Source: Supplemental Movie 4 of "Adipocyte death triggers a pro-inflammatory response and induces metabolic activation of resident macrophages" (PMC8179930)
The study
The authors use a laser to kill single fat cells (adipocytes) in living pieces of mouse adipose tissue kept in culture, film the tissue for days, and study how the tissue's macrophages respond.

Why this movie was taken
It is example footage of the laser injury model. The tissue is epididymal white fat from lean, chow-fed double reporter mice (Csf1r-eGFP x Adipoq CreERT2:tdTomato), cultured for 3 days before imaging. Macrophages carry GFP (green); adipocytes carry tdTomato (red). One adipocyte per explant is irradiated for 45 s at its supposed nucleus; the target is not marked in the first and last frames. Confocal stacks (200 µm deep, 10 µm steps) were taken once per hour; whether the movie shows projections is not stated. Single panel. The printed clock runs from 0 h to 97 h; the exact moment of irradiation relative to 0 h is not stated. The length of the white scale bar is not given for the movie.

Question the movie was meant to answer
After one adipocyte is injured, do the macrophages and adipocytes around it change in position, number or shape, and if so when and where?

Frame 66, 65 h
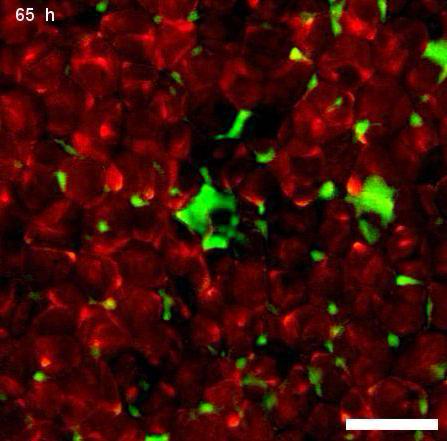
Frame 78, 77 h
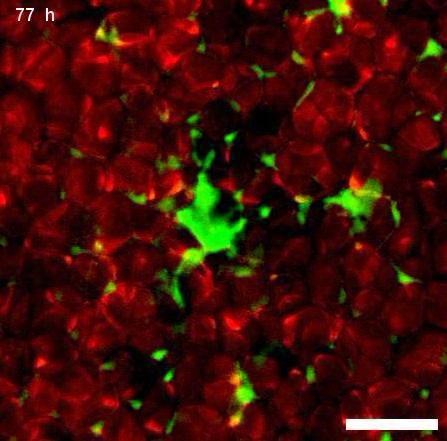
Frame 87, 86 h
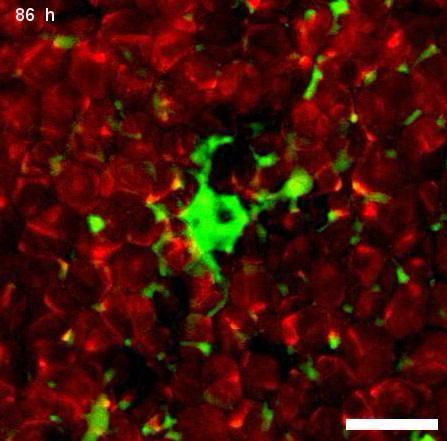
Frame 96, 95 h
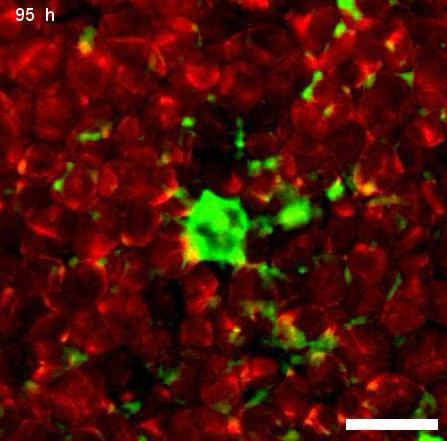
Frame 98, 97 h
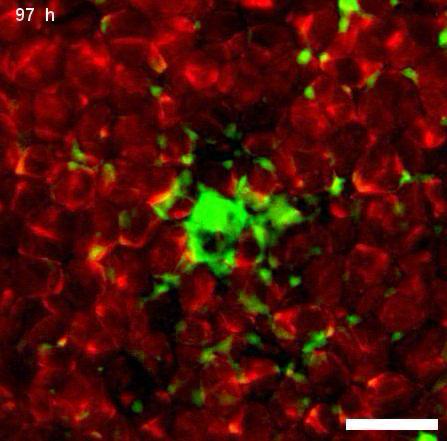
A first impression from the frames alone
A nearly adipocyte-sized macrophage mass appears to leave its long-held site and dock repeatedly on the crown. Frames: the mass holds one site for days, stretches toward the crown at about 80 h, is back at 83 h and ragged at 85 h. A rounded body tethered to the crown lies midway at 86 h, a thick body is docked at 91 h, a rounded one stands apart at 94 h, and one spreads processes that meet the crown at 97 h. Knowledge: macrophages are usually thought to join crowns as single cells. Inference: a cluster or giant cell may leave an older site as a unit, dock and undock. Hourly sampling does not prove that it is the same body.

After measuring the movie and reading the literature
Large macrophage body moves toward a dying-cell crown
In one film of living mouse fat, one macrophage body almost as big as a fat cell stayed near one spot for about three days, moved toward the macrophage crown around the laser-targeted fat cell, went back, and set out again until a body touched the crown, but whether it was one cell, a cluster, or the same body throughout was not tested.

The limits come first. This is one mass in one explant, and identity, cell number and depth cannot be tested from an hourly, unlabelled movie. Repeated docking was tested and not supported.

After one fat cell was laser-irradiated, macrophages built a crown around it. Another macrophage mass, 1200-1500 px against a median of 94 px for other GFP objects, lay about 170 px to the right. It kept to this site through 0-76 h, but thinned and split at 11-20 h before re-forming.

From 77 h it behaved differently. It stretched towards the crown; at 79 h most of it lay in the gap with a tail to the old site; by 82-83 h it was back. At 84-85 h it left again, partly in pieces; at 86 h a rounded body had a strand to the crown, and at 87 h a body touched it.

Area measurements support movement. When the site lost GFP area the gap gained it, and the reverse; the sum was only roughly conserved (1107-1825 px). Hourly changes correlated at -0.73. Of 306 control region pairs, two were as anticorrelated and none of those matched the amplitude. The boxes were chosen after the event was seen and controls overlap, so this is descriptive. Tissue shift was about 0.1 px.

Several results speak against the wider reading. At 88-90 h no large body is visible and the crown gains no matching area. Later crown and gap changes are unrelated (r=+0.14). The largest piece fell to 655 px at 84 h. Colour was inconclusive. The only other persistent large mass broke up and vanished without relocating, so one of two moved to the crown. Bodies at 91-97 h may be newly gathered macrophages.

What is seen is one excursion and return, a second departure and one contact. That one body made both trips is inferred; attraction by the crown, and cell against cluster, are untested. The paper proposes chemotaxis within the tissue.

The source paper does not describe this in the parts examined. Fig. 2B-C appears to show this explant, cropped and ending at 72 h; Fig. 2E measures only around the target. Figs. 5-7 were read as legends only. The nearest paper opened, a review of giant cells in fat, describes lipid uptake, not travel to a crown; the study it cites could not be opened. Searches found no match. The other three movies cannot test it.

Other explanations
1. Loose cluster whose cells separate and regroup (about 25%). For: pieces at 84 h and 11-20 h, largest piece 655-738 px at two steps. Against: out-and-back within about 5 h with roughly conserved total area.
2. Dispersal at the site plus different local macrophages gathering near the crown (about 25% for 83-87 h, about 55% for 91-97 h). For: the other large mass (2208 px at 0 h, 622 px at 11 h; last large body gone between frames 15 and 16) vanished without visible relocation; GFP around the crown rises late. Against: stepwise exchange at 77-85 h.
3. Vertical movement or plane choice (about 10% for the transit, about 50% for the 88-90 h gap). Stacks were flattened by maximum intensity for quantification; the movie's display is not stated. Against: the mass appears at displaced intermediate positions.
4. Drift, bleaching, saturation or splicing (<3%): excluded by registration; body saturation mostly <10%, 15-25% at 87 and 91-94 h.
5. Tissue contraction carrying it (<5%): the red landmark at the old site stays.
Colour does not settle identity: body R/G 0.33-0.66, crown about 0.2, other macrophages 0.6-0.85, confounded by overlying adipocytes.

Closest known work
Nearest opened: PMC8603524 (review, keyword passages). Multinucleated giant cells ('adipoclasts') in obese fat; cites Braune et al. 2021 (Diabetes) for live imaging of them taking up large lipid remnants. Same: oversized macrophages in live fat. Left as new: travel of a large body from a distant site, with a return, to a crown in lean fat; whether it is a giant cell is unknown here. Braune 2021 was not found by search and not opened; it is the likeliest precedent.
PMC8179930 (opened, source): resident macrophages gather round the killed adipocyte, chemotaxis proposed; no large body followed.
PMC12848297 (opened by keyword): same kind of explant, lysosomal exocytosis; no passage on migration or giant cells returned. Cites Gericke 2015 (live imaging of macrophages in fat explants), not found or opened.
PMC11640804 (abstract opening only): double-reporter explants, dedifferentiation; not opened.
PMC4878183 (abstract only): foam cells form at dead adipocytes; not opened.

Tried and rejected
Drift, repeated frames and bleaching: rejected as causes. Area budget for absorption into the crown at 88-90 h: no matching rise, merger not demonstrated. Crown-gap exchange at 84-97 h: r=+0.14, repeated docking not supported. Colour ratio as fingerprint: inconclusive. Other movies for replication: wrong conditions and field. The second large mass as comparator: vanishes without visible relocation, which speaks for dispersal as a rival.

